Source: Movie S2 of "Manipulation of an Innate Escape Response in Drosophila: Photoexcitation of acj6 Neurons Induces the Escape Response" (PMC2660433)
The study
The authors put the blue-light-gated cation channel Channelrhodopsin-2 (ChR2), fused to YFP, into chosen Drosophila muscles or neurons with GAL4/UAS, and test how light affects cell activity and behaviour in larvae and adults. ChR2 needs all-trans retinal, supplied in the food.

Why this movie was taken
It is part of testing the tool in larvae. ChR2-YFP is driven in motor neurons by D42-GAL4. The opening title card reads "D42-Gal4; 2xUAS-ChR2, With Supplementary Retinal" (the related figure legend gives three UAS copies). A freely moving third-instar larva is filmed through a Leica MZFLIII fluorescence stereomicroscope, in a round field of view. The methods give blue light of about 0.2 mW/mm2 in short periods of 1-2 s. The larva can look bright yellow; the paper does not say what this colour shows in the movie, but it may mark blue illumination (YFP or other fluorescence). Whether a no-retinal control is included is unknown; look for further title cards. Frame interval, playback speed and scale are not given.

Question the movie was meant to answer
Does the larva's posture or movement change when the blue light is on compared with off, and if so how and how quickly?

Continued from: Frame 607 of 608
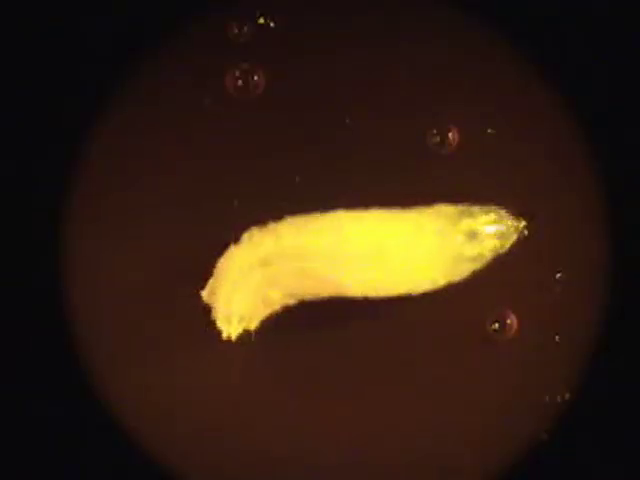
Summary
In a crawling larva, central circuits fire motor neurons segment by segment, and muscles squeeze a fluid-filled body forward. Here D42-GAL4 puts ChR2 into those neurons, and fed retinal makes the channel light-sensitive, so blue light should depolarise many of them at once. Times are frame numbers, because the real frame interval is unknown.

From frame 133 to 243 the larva reached, bent its head and completed a crawling stroke. Blue light arrived at about frames 243-247. By frame 249 head and tail were pulling inward together, and about a sixth of the length was lost. By frame 325 the larva was about a quarter shorter, straight, blunt-headed and stationary.

Light left between about frames 327 and 335, yet the body was still short at frame 341. Side-to-side bending returned by frame 413, lengthening and a strong head sweep by 473, and reaching on a new heading by 509. A probable forward contraction wave followed by frame 607, when most of the lost length was regained, but no complete stroke.

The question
Yes: posture and movement both change. Light off, the larva crawls (frames 133-243). Light on, it shortens within about four frames of the light spreading over it (245-249), then stays contracted and stops crawling (through 325-333). Light off again, the contraction outlasts the light (341), and bending and reaching return over tens to hundreds of frames (413-607).

The movie answers the behavioural question clearly for this larva, but timing only in frames. It answers the cause only partly: this is one pulse in one animal, with no retinal-free D42 control. Two outside comparisons favour ChR2-driven motor neurons over the larva's own light response. In the paper's Movie S1, an unfed larva carrying ChR2 in muscle keeps its length and keeps sweeping its head through a blue pulse, while a fed one shortens. In other work, retinal-fed third-instar larvae with a ChR2 variant in motor neurons shorten to about three quarters of their length in blue light, and unfed ones do not contract [PMC4971487].

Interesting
First, most of the shortening took about ten frames, but recovery took many tens. Channel closure alone should be much faster, so lingering motor firing, slow muscle relaxation or a delayed restart of the crawling circuits may set the pace. The fed muscle-ChR2 larva in Movie S1 regained its length within about 20 frames of light-off, so slow muscle relaxation is probably not the whole story, if both movies play at the same rate. The delay is clear; its cause is uncertain. Motor nerve recordings and muscle calcium imaging after light-off could separate these.

Second, bending returned before lengthening or any contraction wave. Circuits for head sweeps may recover sooner than those for peristalsis, or bending may simply need less fluid movement. I am moderately sure of the order, in one animal. Repeated pulses with calcium imaging of motor neurons across segments could test it.

Third, the larva left its contraction on a turned heading. This could be avoidance of blue light, a reaction to the forced contraction, or ordinary exploration, since freely moving larvae routinely pause, sweep the head and choose a new direction [PMC3156121]; confidence is low. Turn angles could be compared in retinal-fed, unfed and driver-free larvae, and in ChR2 larvae lacking their own light sensors.

